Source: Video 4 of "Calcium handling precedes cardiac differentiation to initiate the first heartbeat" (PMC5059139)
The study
The authors film freshly dissected, living wild-type mouse embryos while the cardiac crescent, the first heart structure, is forming. They define crescent stages 0 to 3 by shape and ask how calcium handling begins, using live imaging and drugs that block calcium channels and exchangers.

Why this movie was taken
It is part of the basic description of calcium in untreated crescents, here probably at high resolution at stage 0, the first recognisable crescent. The embryo is loaded with the calcium dye Cal-520, shown in rainbow colours (signal rises with calcium), over a gray transmitted-light (DIC) image. Resting signal was subtracted as background. Single panel, one confocal optical section, about 10 frames per second; printed clock 0 to 97 s. Scale bar probably 10 µm.

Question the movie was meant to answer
Does calcium change in cells of the early crescent, where, and with what timing in different cells?

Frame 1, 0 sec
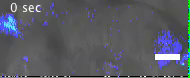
The cardiac crescent is the first recognisable heart structure in the mouse embryo, a band of mesodermal progenitors that are becoming cardiomyocytes and will later fold into the heart tube. In a working heart muscle cell, resting cytosolic calcium is kept low. Depolarisation opens L-type channels, stored calcium adds to the rise, and pumps and the sodium-calcium exchanger clear it, while gap junctions spread the excitation so that neighbours fire together. The study from which this movie probably comes reported that crescent cells begin with isolated, unsynchronised calcium transients dependent on the exchanger NCX1, before L-type channels support coordinated waves. This untreated embryo, probably at stage 0, tests whether single cells are already active and whether they share timing.

At this moment most of the tissue shows no rise above its subtracted resting signal, while two well-separated patches, at opposite ends of the field, report raised Cal-520 signal. Each is about 10 µm across or less, so each is probably one cell. The stronger patch has the larger increase in dye signal, which may reflect dye loading as well as calcium. The silent tissue between them argues against a shared wave at this instant, but one frame cannot show whether either cell is rising, falling or steadily elevated. The scattered specks are too small to be cells and are probably detector noise.

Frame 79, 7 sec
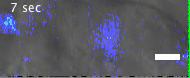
The crescent cells are raising and clearing calcium on their own schedules. The right-hand cell returned to near rest within about a second, so the first frame caught it late in a transient, while pumps and probably NCX1 were removing its calcium. A previously quiet region in the middle of the field then began to rise at about 2 to 3 s and has levelled off since about 6 s. Its elongated patch, probably one cell or two in contact, starts in its lower part and fills in place, and the tissue between it and the other active cells stays silent, which argues against a wave passing through.

A climb lasting some 3 to 4 s is far slower than the upstroke driven by an action potential in mature heart muscle. It suggests gradual entry or store release that first outpaces removal and then is balanced by it, though this movie cannot identify the route.

The left-hand cell stays elevated, dimming only slightly. It could be in a prolonged rise, or be stressed or heavily dye-loaded.

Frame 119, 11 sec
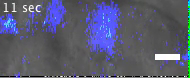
A second cell starts a calcium rise of its own while the central patch nears its peak, so neighbours are active in overlapping but unmatched windows. The new cell, between the left-hand cell and the central patch, is almost at rest until about 9 to 10 s and is still filling at 11 s. Tissue about one cell wide stays quiet between it and the central patch, which argues against spread through this plane, though a link above or below cannot be excluded.

The central patch fires in stages. Its lower part, already raised, holds level to about 8 s. Its upper part and the flank facing the second cell stay near rest until about 9 s and then both fill within about a second, roughly 6 s after the lower part began. The patch now measures about 12 by 19 µm. This could be one cell in which a slow rise reaches a threshold for amplified release or entry, but the step happens mostly in tissue that the slow rise had not reached, so touching neighbours joining fits at least as well.

The left-hand cell stays elevated without a clear transient.

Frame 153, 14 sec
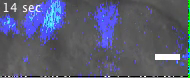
Two touching crescent cells are now loading calcium while the central patch clears its own. The second cell's Cal-520 signal kept climbing from 11 to 14 s, its upper end about a second ahead of its lower end, so its rise takes several seconds.

Its neighbour, toward the left-hand cell, has been rising weakly since about 11 s, paused near 13.5 s and is now filling in. Its signal level is climbing gradually, so the sudden filling by 14 s is partly the display threshold being crossed and is weak evidence for a fast release step. Because these cells touch, the second may have helped trigger its neighbour through junctions. The lag of seconds is far too slow for ordinary electrical spread, and chance overlap remains possible.

The central patch loses its flank nearest these cells first, together with its lowest end, and narrows to about 8 µm, while its core and upper part stay raised. The flank's rise lasted only about 3 to 4 s, so it behaves as a separate, touching cell that fired briefly. The left-hand cell remains elevated.

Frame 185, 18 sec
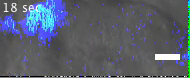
The central patch finishes its calcium transient just as the two touching cells reach high calcium together, so activity has moved between cells without joining them all. The remaining core thins along its whole length between 15 and 17 s and is at rest by 18 s. The patch as a whole was active for roughly 15 s, but its parts were not: the lower part was raised for about 9 to 12 s, the upper part for about 7 s and the flank for about 3 to 4 s. That mixture fits two or three touching cells firing in overlap better than one long transient. Decay in place fits removal across each cell, probably by pumps into stores and by export through routes such as NCX1.

The neighbour climbs steadily through 15 to 18 s while its partner is already high. Rising beside an active cell makes local coupling plausible, but does not prove it.

By 18 s the highest calcium lies along both sides of their contact, while the second cell's far flank has dimmed. That flank may be clearing first, or may be a separate overlapping cell. The left-hand cell remains elevated.

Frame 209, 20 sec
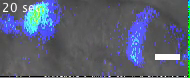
A crescent cell near the right-hand cell suddenly fills with calcium, while the two touching cells fall out of step. The new region is near rest, with only sparse, weak Cal-520 signal, until about 19.4 s. Its lower body then fills within about half a second, and its upper end catches up by 20 s. That order would fit release or entry spreading along the cell, although a higher resting level in the lower body could also make it cross the display threshold first. It is about 7 by 23 µm, so probably one elongated cell or two end to end. Its centre lies about 12 µm from that of the just-recovered central patch, so it is a different cell. The silent tissue between it and the pair argues against a direct trigger in this plane.

At the tissue edge beyond it, on the outer flank of the right-hand cell, weak signal has been building slowly since about 16 s, another start with its own timing.

The pair does not peak together: the neighbour is still climbing, while the second cell dims from about 19 s. If junctions link them, their calcium levels are not held equal. The left-hand cell remains elevated.

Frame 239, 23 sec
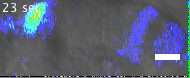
The elongated crescent cell passes its calcium rise from its lower body to its upper end, then clears it. The lower body reaches half its rise about 0.8 s before the upper end, some 22 µm away, and begins to dim while the upper end is at its peak, so unequal resting calcium alone does not explain the order. Travelling release or entry within one cell fits, at roughly 25 to 30 µm/s, though two end-to-end cells firing in turn would look similar. Clearance is well under way by 23 s, faster than in the central patch. A weak fringe beside the lower body may be another cell beginning to rise.

Near the tissue edge, the outer flank keeps rising slowly, and from about 22 s the rounded body of the right-hand cell beside it starts to load as well, probably for its second transient. The flank led by several seconds, so it is probably a separate, overlapping cell. A thin quiet strip separates the right-hand cell from the fading elongated cell, so a trigger between them is possible but unproven.

In the pair, the neighbour climbs to a peak near 22 s as the second cell continues clearing, further separating their timing. The left-hand cell remains elevated.

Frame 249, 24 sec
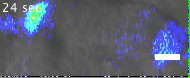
The right-hand cell keeps loading calcium while the elongated cell beside it returns almost to rest, so two close neighbours move in opposite directions within about a second. The elongated cell's Cal-520 signal breaks up along its whole length, ending a transient of about 5 s, against roughly 7 to 12 s in the parts of the central patch. Crescent cells therefore differ in transient length as well as timing, perhaps through different calcium loads or removal capacity. The fringe beside its lower body has not filled, but it stays weakly raised as the elongated cell fades.

The right-hand cell's rise is still steepening. Higher calcium appears at its lower end near 23.5 s and extends up through its body by 24 s, while its outer flank, which began earlier, stays lower. This fits release or entry spreading within the rounded cell, beside a separate, overlapping flank cell. Starting at the lower end gives no clear support for a trigger across the quiet strip.

In the pair, the neighbour stays high but has passed its peak, and the left-hand cell remains elevated.

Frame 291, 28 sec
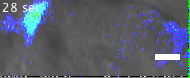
The right-hand cell completes its transient and clears it quickly. Its rounded body, about 10 µm wide, peaks near 25.5 s, stays high until about 26 s, then loses most of its calcium within about 1.5 s and is almost at rest by 28 s. At roughly 5 s from its first clear rise, it resembles the elongated cell, so slow clearance like that low in the central patch is not universal here. Its outer flank began to rise about 5 s before the body, peaks near 26 to 27 s and remains elevated. Starting earlier, rising more slowly and outlasting the body, it is best read as a separate, overlapping cell, and the order gives no sign that the rounded body triggered it.

Toward the elongated cell's upper end and in the strip beyond it, weak Cal-520 signal returns around 25 to 26 s, then fades without a full transient. This may be a subthreshold rise, though light from the bright cell could contribute.

In the pair, the neighbour clears slowly from its core, while its lower tip gains a little calcium. The left-hand cell remains elevated.

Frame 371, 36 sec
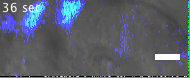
More crescent cells start calcium rises while older ones are still being cleared. Next to the slowly clearing neighbour, on its far side, Cal-520 signal is sparse at 33 s, fills at a low level by 34 s and is high by 36 s. Its centre lies about 6 µm beyond that of the second cell of the pair, with only a small overlap, so it is probably a third cell and not a repeat by its partner. The second cell itself stays low.

A slender cell between the central patch and the elongated cell rises from about 29 s, lower part first, within about half a second, and fades slowly from about 32 s. It lies where a weak fringe persisted beside the elongated cell from about 22 s, so that fringe was probably this cell's own slow lead-in. The central patch, about 6 µm away, stays at rest. The rises so far therefore involve many different cells, and few have yet been seen to fire twice.

The neighbour falls slowly, with a brief recovery near 29 s, and is still elevated. The right-hand cell's outer flank is almost clear by about 34 s, and the left-hand cell remains elevated.

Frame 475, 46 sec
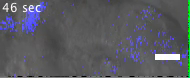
The third cell, next to the pair, completes its transient and returns to rest, while the pair's neighbour is still not fully clear. The third cell's Cal-520 signal peaks near 37 s, fades first from its core, is uniformly low by 43 s and is almost gone by 44 s. The whole transient lasts about 10 s, and the fade across the whole body fits removal throughout the cell. The neighbour drops to a low level by 39 s, stalls near 40 to 41 s while the third cell is falling, then declines again, so its recovery stretches over 20 s or more. Small entry or release events may slow it.

The slender cell loses its upper signal first and is at rest by about 39 s, roughly 10 s after its onset.

From 44 s, weak, patchy signal gathers across the elongated and right-hand cells' territory and up toward the tissue edge. Several cells may be starting slow rises at overlapping times, but none has filled yet. The left-hand cell stays elevated, though its signal is thinning.

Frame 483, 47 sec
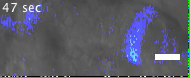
The elongated cell, or another cell with the same outline, fires again from its lower end, about 27 s after its first onset. Weak Cal-520 signal had gathered along its length since 44 s. The lower tip then fills first, the lower body follows within a few tenths of a second, and the upper end fills last, by 47 s, while the lower body still holds the highest calcium. This repeats the earlier direction and a similar pace, so the lower end is probably a preferred start site, perhaps with denser release channels or stronger entry. Two end-to-end cells firing in order remain possible.

A slow lead-in before a fast step again suggests a threshold, after which calcium-triggered release could carry the rise along the cell.

The right-hand cell's territory stays sparse, so the weak signal I read as several cells starting together has so far become one transient, without recruiting that neighbour. The left-hand cell and the pair's slowly clearing neighbour remain weakly elevated.

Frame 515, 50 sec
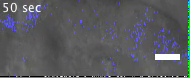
The elongated cell finishes its second transient and clears it quickly, returning almost to rest by 50 s. As calcium passes its peak in the lower body, the upper end rises steeply within about half a second and reaches the higher level, holding it until about 48 s. The rise therefore did not weaken with distance, as simple diffusion from the lower end would; regenerative release or entry along the cell fits better, although two end-to-end cells firing in turn remain possible.

High calcium then retreats over about a second, and Cal-520 signal fades along the whole length, as expected if pumps, and probably NCX1, act throughout the cell. This transient, about 4 s from the fast fill, resembles the first in duration, direction and upper-end peak, which supports the same cell reloading and firing with its own kinetics.

The right-hand cell stays weakly active without filling; last time it reached half its rise almost 5 s after this neighbour did. The pair's neighbour thins further, while the left-hand cell remains weakly elevated.

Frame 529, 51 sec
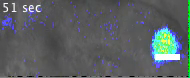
The right-hand cell fires again, reaching half its rise at about 50.9 s, some 27 s after the same point of its last transient. The elongated cell also repeated at about 27 s, and the lag between the two was 4.7 s both times, so these neighbours keep their order, interval and spacing. A fixed lag makes weak coupling plausible, but independent cells with similar reload times would also look like this over one repeat. The elongated cell is almost at rest by the time the right-hand cell fills, so a direct trigger would need a slow link.

Weak Cal-520 signal thickens through the cell between 50 and 51 s, then calcium climbs steeply within about half a second. The lower end leads only slightly, by about 0.2 s, and the upper body then becomes highest. That lead is too short to establish a preferred start site here, but the steep rise after a weak lead-in fits release or entry amplifying itself.

The weak signal across this territory was therefore partly this cell's lead-in. The pair's neighbour keeps thinning toward rest; the left-hand cell remains weakly elevated.

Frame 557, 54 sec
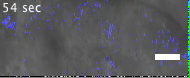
The right-hand cell completes its second transient, clearing calcium quickly across its whole body. Its Cal-520 signal peaks near 52 s, starts falling within about half a second, drops steeply from 53 s and is almost at rest by 54 s. The fall from peak to half takes about 1.3 s, as in its first transient, so removal capacity seems to be a stable property of this cell, probably set by store pumps and exporters such as NCX1. The peak came only about 1 s after the fast rise began, against more than 2 s before, so release or entry built up faster this time.

The outer flank gains only weak signal, which fades with the body and may be light from the bright cell. If it is a separate cell, it does not follow every firing, which weakens the case for tight coupling.

Weak signal has been gathering in the central patch's territory since before 50 s and below it from about 52 s. These may be lead-ins, but neither has filled. The left-hand cell remains weakly elevated.

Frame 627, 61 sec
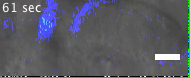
Two crescent cells load calcium about a second apart and at different speeds. A curved cell, not clearly active before, is nearly at rest at 54 s, fills along its length by 55 s, its end nearest the upper edge of the field slightly ahead, and is highest around 56 to 58 s. It then clears slowly and is still partly elevated at 61 s. Its slender, arched outline and its centre, some 7 µm from that of the third cell, make it a different cell.

The other lies where the second cell of the pair fired earlier and has a similar outline, so it is probably the second cell again, about 45 s after its first onset. It starts weakly at 55 s and climbs over some 4 s to a sustained high, now lower part first, so entry or release outpaces removal for longer. Its former partner, the neighbour, is at rest and does not join, so their earlier overlap was not an obligatory link. A quiet strip about 5 µm wide separates the second cell from the curved one.

The weak signals in and below the central patch fade without filling, so they were not lead-ins to full transients. The left-hand cell is close to rest. It has declined steadily since the first frame without a single transient, which would fit bleaching or dye loss as well as slow clearance.

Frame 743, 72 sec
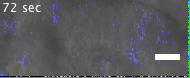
The two active crescent cells clear their calcium one after the other, returning the middle of the tissue to rest. The curved cell did not clear steadily: its Cal-520 signal thins at 63 s, recovers near 65 s, then mostly vanishes between 67 and 68 s. A small extra release or entry probably interrupted removal, stretching this transient to about 14 s. The second cell stays high until about 65 s, then loses calcium from its lower end upward over some 6 s and is nearly clear by 72 s. It filled from the same end, so its lower part may lead both the rise and the recovery. Its whole transient, about 17 s, again makes it one of the slow cells here, as in its first firing.

Weak signal appears across the elongated and right-hand cells' territory near 65 s and fades by 68 s without filling. Part of it lies in the strip between these two cells. It is probably a subthreshold rise, though a slight focus shift could contribute. Sparse signal returns along the elongated cell by 72 s, some 26 s after its last onset, which would fit reloading toward threshold.

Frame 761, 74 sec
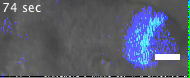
The elongated cell fires a third time, 26 s after its second onset, and the activity now runs almost directly into the tissue beside it. Cal-520 signal concentrates at its lower end near 72 s, fills the lower body by 73 s and reaches the upper end last. The site and direction repeat, so the sparse signal at 72 s was probably a lead-in, but the rise takes about 1.3 s to cross the 22 µm cell, roughly 17 µm/s, slower than the 25 to 30 µm/s before.

From about 73 s calcium also rises alongside, lower end first, and by 74 s a slim, curved band there holds the highest level. The band lies in the strip that stayed quiet between the elongated and right-hand cells during their earlier firings, so it is probably an intervening cell that had not fully fired before. Only weak signal reaches the right-hand cell itself so far. A cell firing within a second of its active neighbour strengthens the case for local coupling, perhaps through gap junctions, although chance remains possible. The rest of the tissue stays near rest, so any recruitment is local.

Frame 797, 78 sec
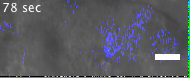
Activity now moves outward through three neighbouring territories in about 2 s: the elongated cell, the intervening band, then the right-hand cell. The right-hand cell, weak at 74 s, fills across its roughly 10 µm body and reaches the highest calcium of the group near 75 s, as the band drops. It fires about 2 s after the elongated cell, against 4.7 s twice before, and about 23.5 s after its own last firing, against 27 s. Firing early when the cell between them is also active strengthens the case for local coupling. At roughly 6 µm/s the sequence is far slower than electrical spread through well-coupled heart muscle, and independent firing is still possible.

The band half-clears by about 75 s and is empty by 76 s, reopening the quiet strip after a transient of only 2 to 3 s. The right-hand cell clears from 76 s to near rest by 78 s, falling from peak to half in about a second as before, while the elongated cell fades along its length.

On the elongated cell's inner side, in the lower part of the central patch, weak Cal-520 signal gathers from about 75.5 s and is strongest low in the patch by 78 s, so activity may be spreading inward too, or this may be an independent start.

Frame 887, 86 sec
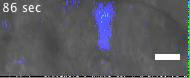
The central patch again fires in two stages, a long weak rise in its lower part and then a full rise in its upper part. Low Cal-520 signal extends up most of the lower part by 79 to 80 s, holds to 82 s and sags near 83 s. The upper part, near rest until then, fills within about 1.5 s before 86 s and holds the highest calcium. The same order and similar places appeared at 3 and 9 s, with a lag of about 6 s then and 8 s now.

The lower end is falling before the upper part fills, and the strong fill stops short of it, so two overlapping cells firing in order fit better than one cell crossing a threshold. If they are coupled, the link is slow. If they are one cell, a plateau of balanced entry and removal must feed a later release. Full firing last came some 74 s earlier, with only a weak rise near 53 s between, so this patch does not share the elongated cell's 26 to 27 s rhythm.

At the upper edge of the field, on the third cell's border, a narrow rim stays weakly raised from about 77 s to the end of this interval. The elongated cell is back near rest by 83 s, well before the upper fill, which weakens the case for a direct trigger of that fill.

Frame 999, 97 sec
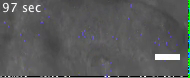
The flank of the central patch, which behaves as a separate touching cell, fires before the rest has finished clearing, and then all return to rest. The upper part holds high calcium until about 88 s and narrows from its lower end by 90 s. By 92 s Cal-520 signal fills the adjoining territory on the side away from the elongated cell, highest low in the body. The upper part is nearly clear by 94 s, roughly 10 s after its fast fill, while the flank cell fades over about 4 s and is at rest by 97 s.

At 92 s the joint patch measures about 12 by 19 µm, matching the widening at 11 s, so the same neighbour probably joined then too. It filled together with the upper part that time but about 5.5 s after it now. So variable a lag weakens the case for a direct trigger, and independent firing fits as well.

The tissue ends almost silent relative to the subtracted resting signal, which may have been taken near here, so absolute calcium is not known. Over 97 s, this plane shows repeated, mostly staggered transients and some ordered local sequences, but no tissue-wide wave. That fits the reported early, uncoordinated stage; without blockers, it cannot show whether NCX1 drives them.

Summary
Crescent cells keep cytosolic calcium low, let it rise through entry or store release, then clear it, probably with store pumps and exporters such as NCX1. In this plane, cells did so largely on their own schedules. The central patch, probably two or three touching cells, was active from about 2 to 18 s and from about 76 to 97 s. A touching pair rose between 10 and 18 s; its second cell fired again near 55 s, about 45 s later, while its neighbour took until about 53 s to clear. The elongated cell fired near 20, 46 and 72 s, and the right-hand cell was half-risen near 24, 51 and 74 s, with transients of about 4 to 5 s. Slower cells took 10 to 20 s or more. A slender cell (29 to 39 s), a third cell near the pair (33 to 44 s), a curved cell (54 to 68 s) and an outer-flank cell (16 to 36 s) each showed one full transient. The left-hand cell's signal declined steadily from the first frame without a transient, so bleaching or dye loss cannot be separated from slow clearance.

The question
The movie answers this partly. Calcium clearly changes in early crescent cells: the frames at 20, 36, 61 and 97 s show different cells active, then near silence. Activity appears in scattered, mostly single-cell-sized patches from the left side to the tissue edge. Timing is mostly staggered and there is no tissue-wide wave. Repeat intervals differ, about 23 to 27 s in the elongated and right-hand cells, about 45 s in the second cell and over 70 s in the central patch. A wider field from the same study also shows scattered, unsynchronised cells, whereas its movie of propagating transients, probably at stage 1, lights most of the crescent together. Some neighbours here overlap (14 to 18 s) or fire in order (72 to 76 s), so weak local coupling remains possible. One optical section cannot exclude links above or below, cell outlines are uncertain, and the stage is only probable. Signal is measured against a subtracted resting phase, so absolute calcium is unknown. Without blockers, the calcium route is untested.

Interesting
1. Several rises begin with a weak lead-in and then a fast step (50 to 51 s), while others fade without filling (65 to 68 s). Slow entry may approach a threshold for store release. In the central patch the weak and strong rises lie in different places, so overlapping cells are likelier there. The pattern is fairly sure, the mechanism a guess. Test by imaging raw fluorescence while blocking ryanodine or IP3 receptors.

2. The elongated cell starts from its lower end each time, and calcium crosses its 22 µm in 0.8, 0.8 and about 1.3 s, or roughly 17 to 28 µm/s. This could be a regenerative wave from a preferred release site. I am moderately sure, since two end-to-end cells could look alike. Test with a membrane label and fast volume imaging, then map release channels.

3. The elongated cell fires before the right-hand cell by 4.7 s twice, then by about 2 s when a cell lying between them fires too. The right-hand cell's interval shortens from 27 to 23.5 s that time. This could be weak coupling through the intervening cell, or similar reload times, and confidence is low because only three firings are seen. Test with gap-junction block, or by ablating the leading cell and measuring its neighbour's timing.

